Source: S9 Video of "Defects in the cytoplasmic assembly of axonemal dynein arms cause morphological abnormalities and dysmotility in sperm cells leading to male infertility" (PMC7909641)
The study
The authors examine men with primary ciliary dyskinesia, an inherited disorder of motile cilia, who carry mutations in genes for factors that help assemble dynein arms (the motor complexes of cilia and flagella) in the cytoplasm. They compare sperm flagella with respiratory cilia by high-speed video, immunofluorescence and electron microscopy.

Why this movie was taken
It is one of a set of high-speed videos of sperm, one per man, with a healthy control in a separate video (S7). This one shows sperm from individual OP-596 II2, who has two different DNAAF7 (ZMYND10) variants: p.Val16Gly and p.Gln164Profs*19. Liquefied ejaculate was filmed at 37 °C on an inverted microscope with a 20x or 40x objective; which one was used here is not stated. Single panel, greyscale transmitted light (it looks like phase contrast), with no fluorescent marker described. The file has 65 frames; frame interval and scale are not given.

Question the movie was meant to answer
Do the sperm flagella of this man move, and if so, how?

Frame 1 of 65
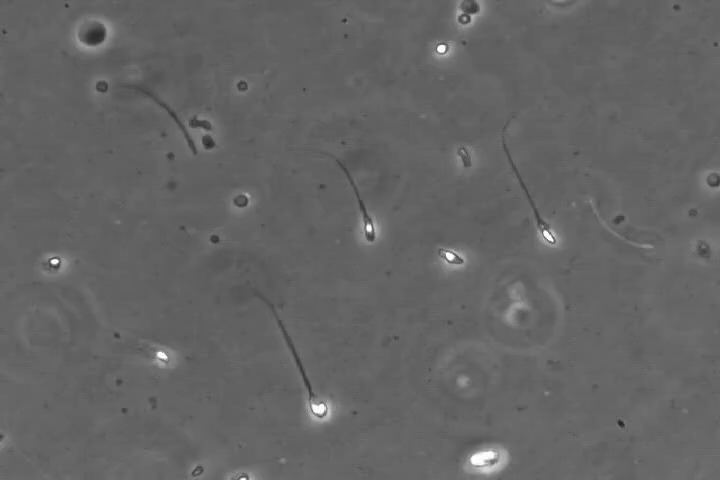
Sperm from this man are about to be tested for whether their flagella can generate a beat. Each cell has a compact head carrying the DNA, a mitochondria-wrapped midpiece and a long flagellum built around an axoneme of nine microtubule doublets and a central pair. In healthy sperm, outer and inner dynein arms use ATP to slide neighbouring doublets; because the doublets are tethered, regulated sliding becomes bends that travel toward the tip and drive the cell forward. Those motors are preassembled in the cytoplasm with help from factors such as DNAAF7 (ZMYND10). One variant here truncates the protein and the other substitutes an amino acid, so the arms may be missing or reduced; the movie reads out the mechanical result, not the arms themselves.

In this frame, three clearly resolved sperm hold nearly straight flagella that curve gently toward the tip, with no obvious succession of opposite bends. That would fit inactive axonemes, but a single frame cannot separate them from beating ones caught mid-stroke. The three share a similar head-to-tail orientation, perhaps from fluid flow. Elsewhere lie tail-like filaments with no clear head and compact bodies with no visible tail, which could be broken cells, debris or sperm tilted out of focus.

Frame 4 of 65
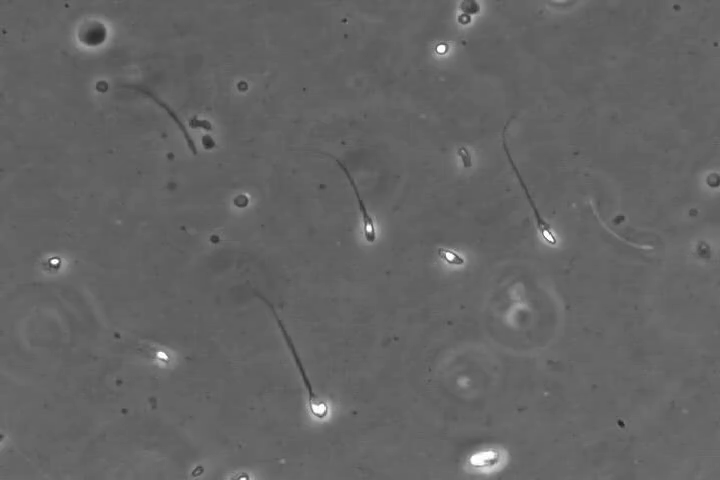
The flagella produce no detectable beat over these four frames. Each of the three clearly resolved sperm keeps the same gentle curve from midpiece to tip, no bend forms or travels along any tail, and the heads neither advance nor rock from side to side, as they would if a beating tail were pushing against them. The headless-looking filaments also hold their shape.

This weakens the idea that the first frame caught beating tails mid-stroke, since a stroke under way should have shifted at least the thin distal part. It fits axonemes whose doublets are not being slid, as expected if too few dynein arms were assembled, and the fixed curve would then be the passive resting shape. The frame interval is unknown, however, so if these frames span only a few milliseconds, a slow beat or a pause between beats could still look like this. Dead or ATP-depleted sperm would look the same.

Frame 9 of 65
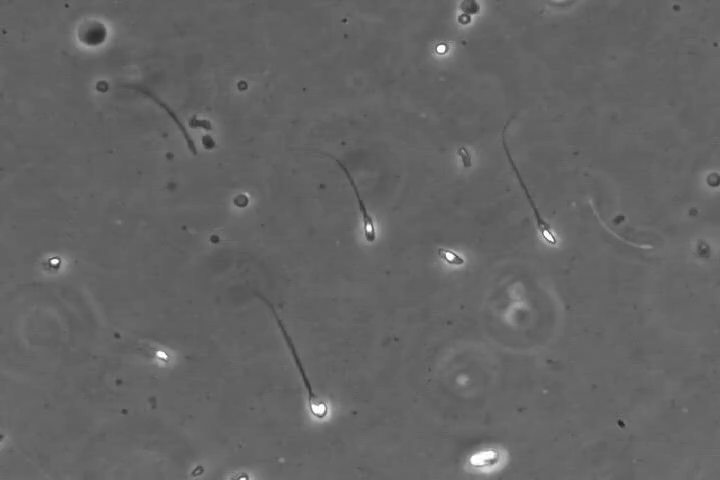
The flagella stay motionless through nine consecutive frames: the three resolved sperm keep the same curve along the tail, including the thin distal part, and no head rocks or advances. A pause between beats now looks less likely. Sperm beat independently of one another, so all three would have to be resting at once, although a very short frame interval could still hide slow movement.

Heads stuck to the glass would not explain the stillness either, because a tethered sperm with working dynein usually keeps lashing its free tail. The fault more probably lies in the flagellum itself, with too few functional arms to slide the doublets, or in a lack of ATP or viability, which this movie cannot tell apart.

No strong common drift carries the cells or particles, so if flow aligned these sperm, as I suggested at the start, it probably did so before filming. A few of the smallest specks do shift by about a fifth of their own width, each in its own direction, which is probably Brownian jitter in free fluid.

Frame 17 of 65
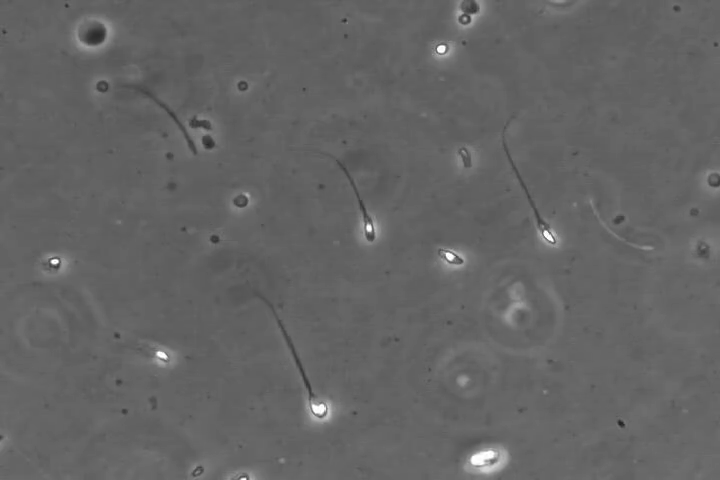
The flagella remain paralysed up to frame 17: all three resolved sperm keep their curve and head position, without even a twitch at the midpiece or tip. That total stillness hints at how deep a motor defect might go. In *Chlamydomonas*, flagella lacking only outer arms still beat, though slowly, whereas losing outer arms together with many inner arms usually paralyses them. If a dynein defect is the cause here, it probably affects both sets, which fits mice without ZMYND10, whose airway cilia lack outer and inner arms alike (PMC5895051). The movie cannot show the arms, and lack of ATP or cell death remains possible.

The tails are nevertheless at least five times longer than the heads, so these sperm did build long flagella. This fits a failure to power the axoneme rather than to extend it: the cilia of those mice keep a normal 9+2 core despite the missing arms. The separation is not universal, since some *Chlamydomonas* assembly-factor mutants also have short or no cilia (PMC9455862).

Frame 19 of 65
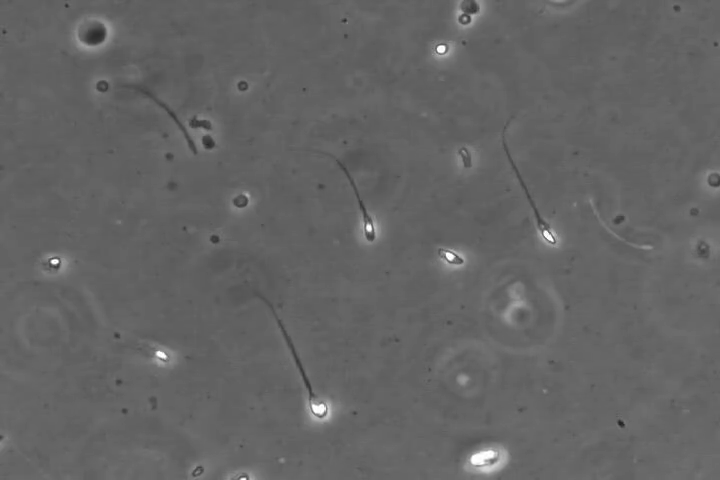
The flagella remain motionless: over these two frame steps none of the three resolved sperm changes its tail curve or head position, and no bend starts at the midpiece, so there is still no sign of dynein-driven doublet sliding.

The surroundings are not frozen in the same way. Several of the smallest specks shift by up to about a quarter of their own width, in different directions, as free particles do by Brownian motion, so at least part of the fluid can move. Other specks and bodies hold still. Some of these are probably stuck to the glass, and at least one is dirt in the optics rather than part of the sample. The heads and tails of the sperm move much less than the free specks, as expected for larger bodies.

In the healthy control film (S7), tails take up visibly new shapes from one frame to the next. If the two films share a frame rate, a normal beat could not hide here; a very slow or intermittent one still could.

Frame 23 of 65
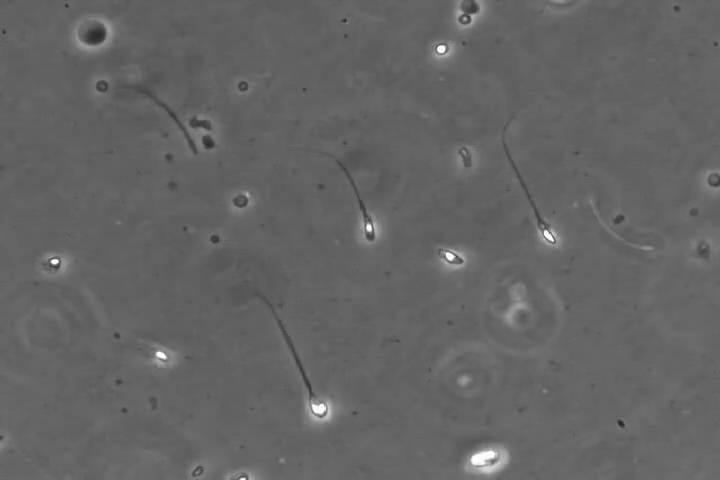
The flagella still do no visible mechanical work: the three resolved sperm keep their tail curves and head positions over these four frame steps, so nothing shows dynein sliding the doublets.

One filament I had called headless, beside the rightmost resolved sperm, ends in a slightly thickened tip, so it may be a whole sperm lying in another focal plane. It too stays bent in one fixed arc. If it is a sperm, four tails are now motionless, and they probably sit at different depths, which makes contact with a single glass surface a poorer explanation.

The blurred, out-of-focus bodies shift more than the sperm do, as do several free specks. Because the blurred bodies lie in another plane, this probably means that the fluid away from the sharply focused layer is also free to move, and a beating tail there would have met no rigid medium. The elapsed time remains unknown, so a very slow or intermittent beat is not excluded.

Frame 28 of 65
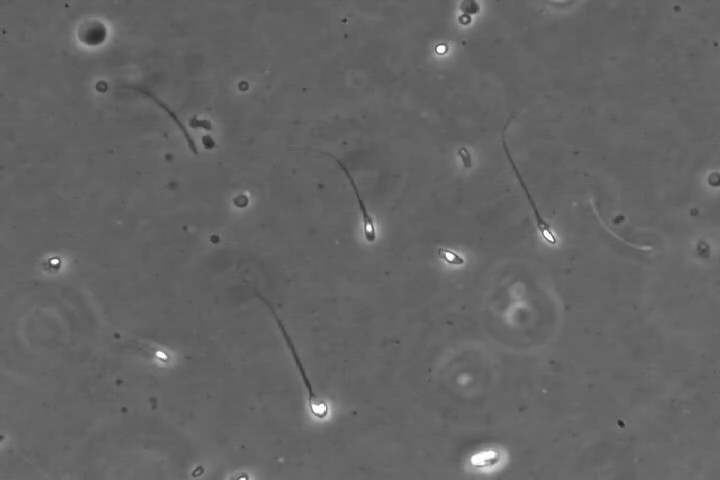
The flagella remain paralysed: through every frame of this interval the three resolved sperm, and the probable fourth beside the rightmost one, keep their curves, and no head rocks or advances. Because no frame shows even a brief departure from these shapes, a beat that happened to return to the same position at the frames compared earlier is an unlikely explanation.

The blurred bodies and several free specks shift again, by up to about a quarter of a speck's width and without a shared direction. This supports Brownian jitter, and so a fluid that does not hold the tails in place. The stillness still fits axonemes with too few working dynein arms to slide their doublets, as a DNAAF7 assembly defect could produce. It does not identify which arms are missing, and without a viability or ATP test, dead or energy-depleted sperm would look the same.

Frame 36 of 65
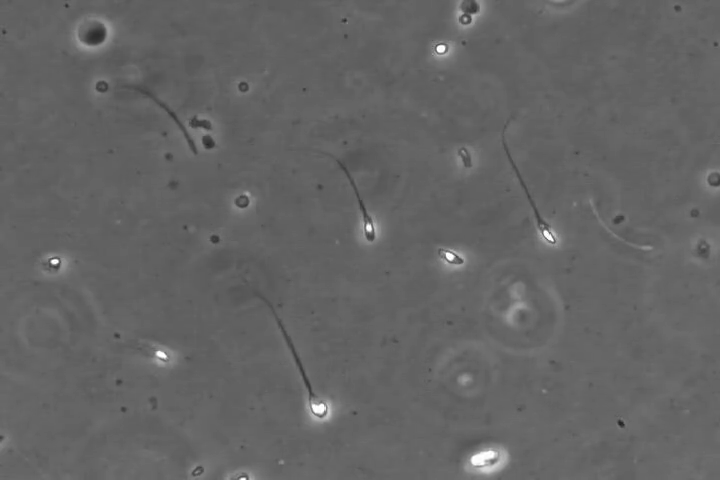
The flagella still show no active bending: over these eight frame steps the three resolved sperm and the probable fourth keep their curves through to the visible tips, and no head turns or advances. More than half the movie has now passed without a sign of doublet sliding, which again fits axonemes with too few working dynein arms, though it does not exclude dead or ATP-depleted cells.

A few small round bodies between the sperm shift by about a tenth of their width, and the smallest free specks by more, in different directions, while other bodies and the sperm heads barely move. This is most simply Brownian motion of particles that are not attached. It shows that enough time has passed for thermal motion to be seen, so a vigorous beat, which moves a tail much farther, should have been seen too. With no frame interval, a very slow or rare beat is still possible.

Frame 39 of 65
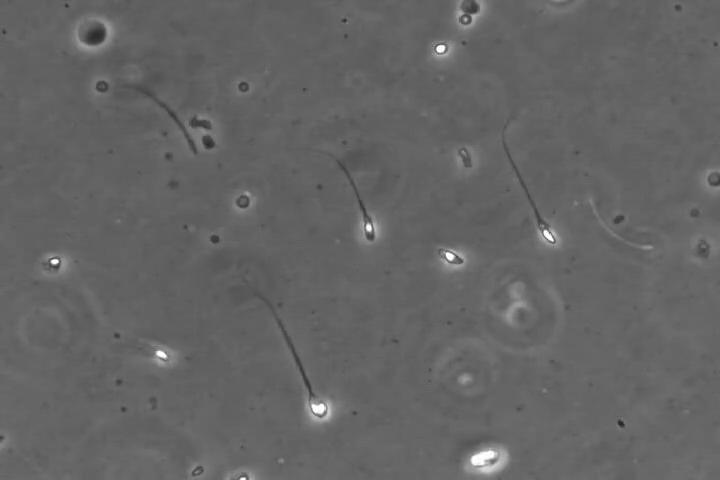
The flagella remain paralysed: over these three frame steps, none of the three resolved sperm or the probable fourth changes its curve, and no head rocks or advances. Most small round bodies move little in this short interval, but one that was already moving shifts again, which keeps Brownian motion the likely explanation.

The shapes being held give a small clue. The tails have one shallow arc or, in the rightmost resolved sperm, a nearly straight shaft with a hooked tip, rather than a series of opposite bends. In other species, sperm that lose ATP abruptly can freeze mid-wave, because dynein locks onto the neighbouring doublet in rigor. Nothing here looks like such a frozen wave, which fits passive axonemes with few working arms. It is weak evidence, since gradual ATP loss or cell death could also leave a relaxed tail.

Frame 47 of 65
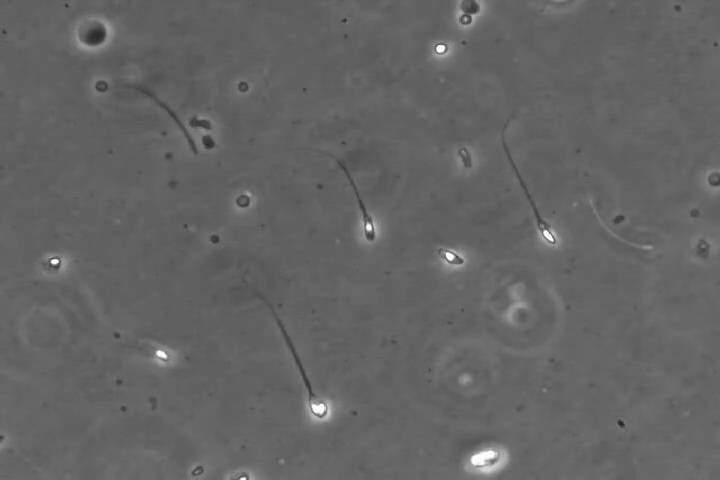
The flagella remain paralysed: through these eight frame steps, none of the three resolved sperm or the probable fourth changes its curve, starts a bend at the midpiece or swings its head. The smallest free specks meanwhile move by up to nearly half their width in unrelated directions, so thermal motion is visible while active bending is not. The middle sperm's head creeps toward its own tail by a few hundredths of its length, the wrong direction for swimming and probably passive.

If the DNAAF7 variants cause this stillness, the genotype makes it informative. The frameshift allele probably supplies little or no working protein, so if the two variants lie on opposite gene copies, any dynein assembly would depend on the p.Val16Gly protein. Sperm with no visible twitch would then suggest that this protein supports too little arm assembly to drive bending. That is a guess from movement alone. Dead or ATP-depleted cells would look the same, and a very slow or rare beat is still possible.

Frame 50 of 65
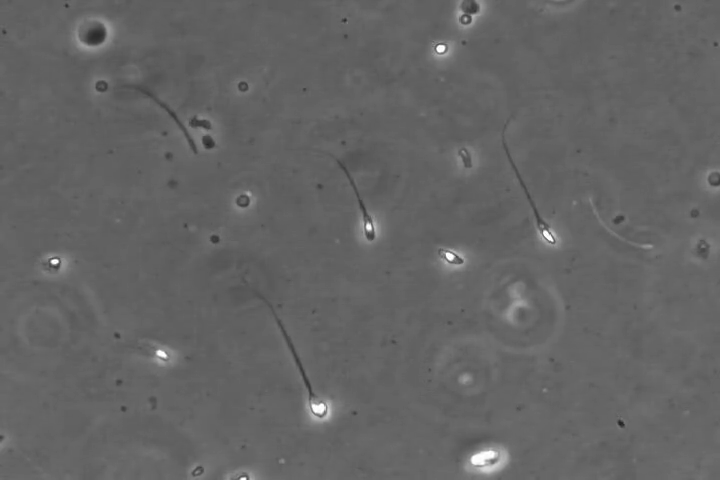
The flagella remain paralysed, with no sign of dynein-driven sliding over these three frame steps: the three resolved sperm and the probable fourth hold their curves, and no head rocks or advances.

The far ends of at least two tails fade out of focus, so my earlier statements that the thin distal part stayed still apply only to what can be seen. That gap probably hides little. In beating human sperm, bends normally start near the midpiece and travel outward, and the reaction forces swing the head from side to side. Here the sharply focused midpieces and heads are both still, so only a weak twitch confined to a blurred tip could escape notice. The stillness adds no new evidence on cause: too few working dynein arms remains the likely reading given the DNAAF7 variants, with cell death or ATP loss not excluded.

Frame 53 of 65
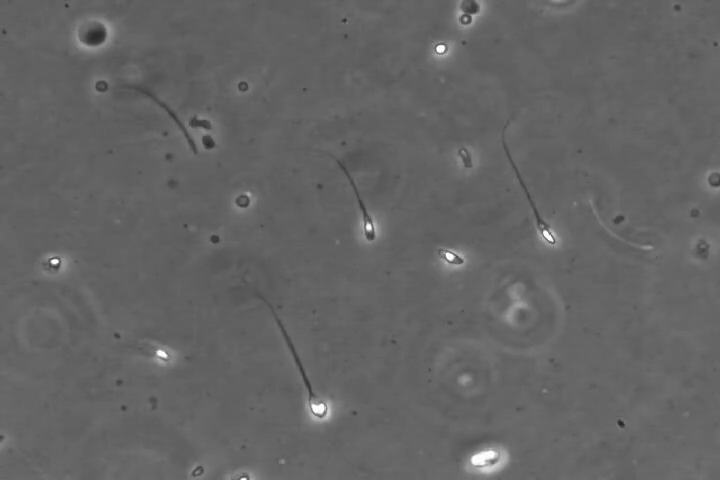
The flagella remain paralysed: over these three frame steps none of the three resolved sperm or the probable fourth changes its tail curve, and no head rocks or advances. Nothing indicates dynein sliding the doublets.

What can be added concerns the sample rather than a single cell. Even a healthy ejaculate contains many immotile sperm, often a third or more, so one still cell would mean little. Here every identifiable sperm is still, and no swimmer has crossed the field in the frames examined. That fits a defect shared by all this man's sperm, as an inherited failure to assemble dynein arms would be. Four cells in one field is a small sample, however, and the unknown duration limits how many swimmers could have passed. Widespread cell death or ATP loss in the ejaculate would look the same.

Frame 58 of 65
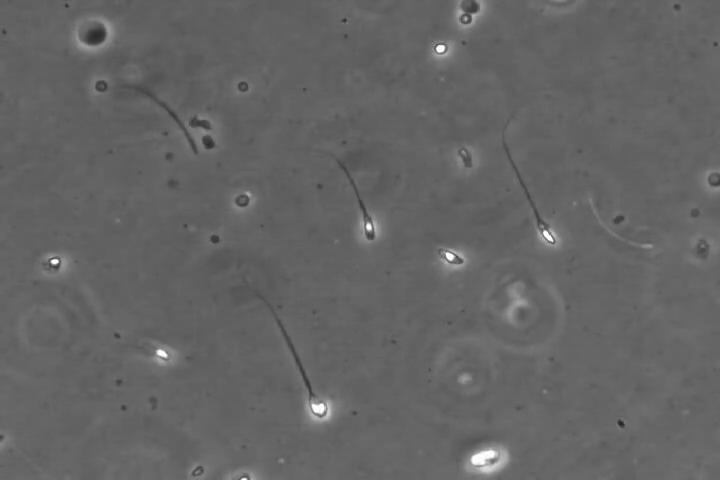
The flagella remain paralysed: over these five frame steps, the three resolved sperm and the probable fourth keep the same tail curves, no bend starts near any midpiece, and no head rocks or advances. The longer, darker filament with no clear head, on the far side of the field from the probable fourth sperm, also keeps its arc. If it is a sperm tail, five are now still.

The surrounding fluid gives the same answer indirectly. A beating flagellum stirs the liquid around it and would sweep loose particles to and fro. Some small bodies here do shift slightly, so they are not all stuck, but each wanders in its own direction, as Brownian motion would produce, with no sign of stirring.

Nothing here changes the reading: too few working dynein arms remains the likely cause given the DNAAF7 variants, but cell death or ATP loss would look the same, and the unknown frame interval still leaves room for a very slow or rare beat.

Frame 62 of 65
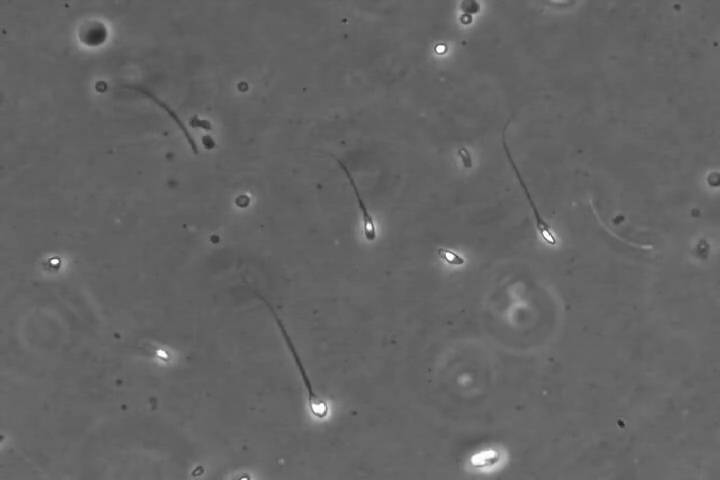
The flagella remain paralysed over these four frame steps. The three resolved sperm and the probable fourth keep their tail curves, and no head rocks or advances, so there is still no sign of dynein-driven sliding.

The uniform stillness makes sense genetically, if the two variants lie on opposite gene copies. Each mature sperm would then carry only one of them, yet no cell here behaves better than its neighbours. In mammals, developing spermatids share mRNA and protein through cytoplasmic bridges, and dynein arms are assembled in that cytoplasm before entering the flagellum. Sperm with either variant would therefore probably receive a similarly poor supply of arms. Four cells cannot test this, and cell death or ATP loss would also stop all of them. A vitality stain, or adding ATP to demembranated sperm, could separate a fuel shortage from a motor defect; this movie cannot.

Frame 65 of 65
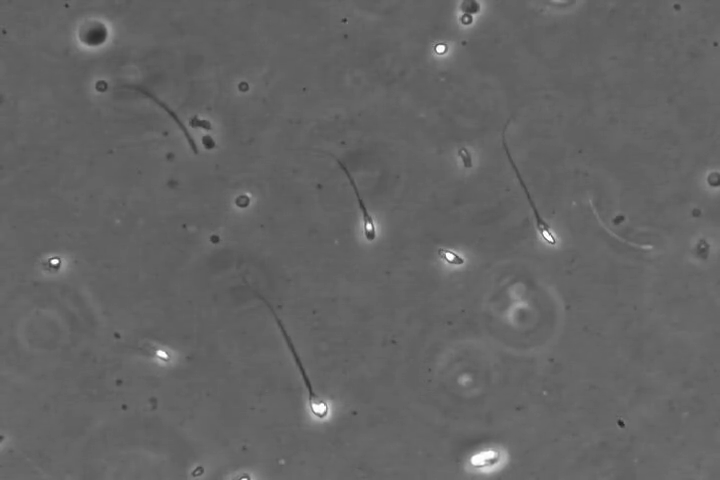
The flagella stay paralysed to the end of the movie: over these last three frame steps the three resolved sperm and the probable fourth keep their curves, no bend starts at a midpiece and no head rocks or advances. The answer for these cells is no detectable beat, rather than a weak or disordered one, as far as this unknown time span can show. Too few working dynein arms, from failed DNAAF7-dependent assembly, remains the likely cause, but cell death or ATP loss is not excluded.

These sperm still reached the ejaculate, which does not require swimming: fluid flow and smooth-muscle contraction carry sperm through the epididymis and vas deferens. The need for a beat comes later, in cervical mucus and at the egg's coat, so sperm like these would probably fail to fertilise naturally. Whether the man's airway cilia are equally still cannot be judged from this movie.

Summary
A healthy sperm swims because outer and inner dynein arms use ATP to slide neighbouring microtubule doublets, and the tethered axoneme turns that sliding into travelling bends. DNAAF7 (ZMYND10) helps assemble those arms in the cytoplasm before they enter the flagellum.

In this man's sperm, no bend appears from frame 1 to frame 65. The sharply focused parts of the three resolved tails hold their line to within a fraction of the tail's own width. The probable fourth sperm and the long filament without a clear head also keep their arcs. No head swings or advances; the middle sperm's head only creeps toward its own tail by less than a tenth of its length, probably passively.

The fluid around them is not frozen. Throughout the movie many small specks wander independently, some by half their width or more, while others stay fixed, stuck to the glass or lying on the optics. This is most simply Brownian motion, so part of the fluid is free and the film is long enough to show thermal movement. Paralysis from too few working arms remains likely but unproven.

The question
These flagella do not beat detectably: there is no wave, twitch or progression, rather than a weak or distorted beat. All frames agree, and frames 1, 19, 36, 53 and 65 show it best. In the healthy control (S7), most tails change shape from one frame to the next and bends travel along them within about five frames. If the two films share a frame rate, an ordinary beat would have been obvious here.

The movie answers only partly for the man, because about four sperm in one field are a small sample. A rare twitch could be missed: most sperm of a *Zmynd10* mutant mouse were immotile, but a few moved abnormally (PMC6044906). It does not show the cause, since dynein arms are invisible here and dead or ATP-depleted sperm would look the same. The companion film of this man's airway cell (S3) also shows cilia with no visible beat. A shared motor defect would fit both, but the vitality of either sample is unknown.

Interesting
1. The three resolved sperm, and roughly the long filament, point the same way. Passive cells may have been aligned by flow during loading, since no active turning is seen. Moderate to low confidence. Test: film several fields after loading in known flow directions, with immobilised control sperm.

2. Two tails change from a thick shaft to a much fainter distal part, with a change of direction there, and the third has a hooked tip. This could be a structural weakness, such as an early end to the sheath around the axoneme, but the tail leaving focus is simpler: in the middle sperm the faint part fades further during the movie. Low confidence. Test: focal stacks, tail-length measurements and electron microscopy along the tail.

3. A filament without a clear head and bright bodies without a clear tail lie in the same field. Some sperm may have a fragile head–tail junction, or broke during handling. At least one bright body trails a short faint streak, so it may be a whole sperm tilted out of focus. Low confidence. Test: stain DNA and tubulin, and count separated parts against control samples handled identically.

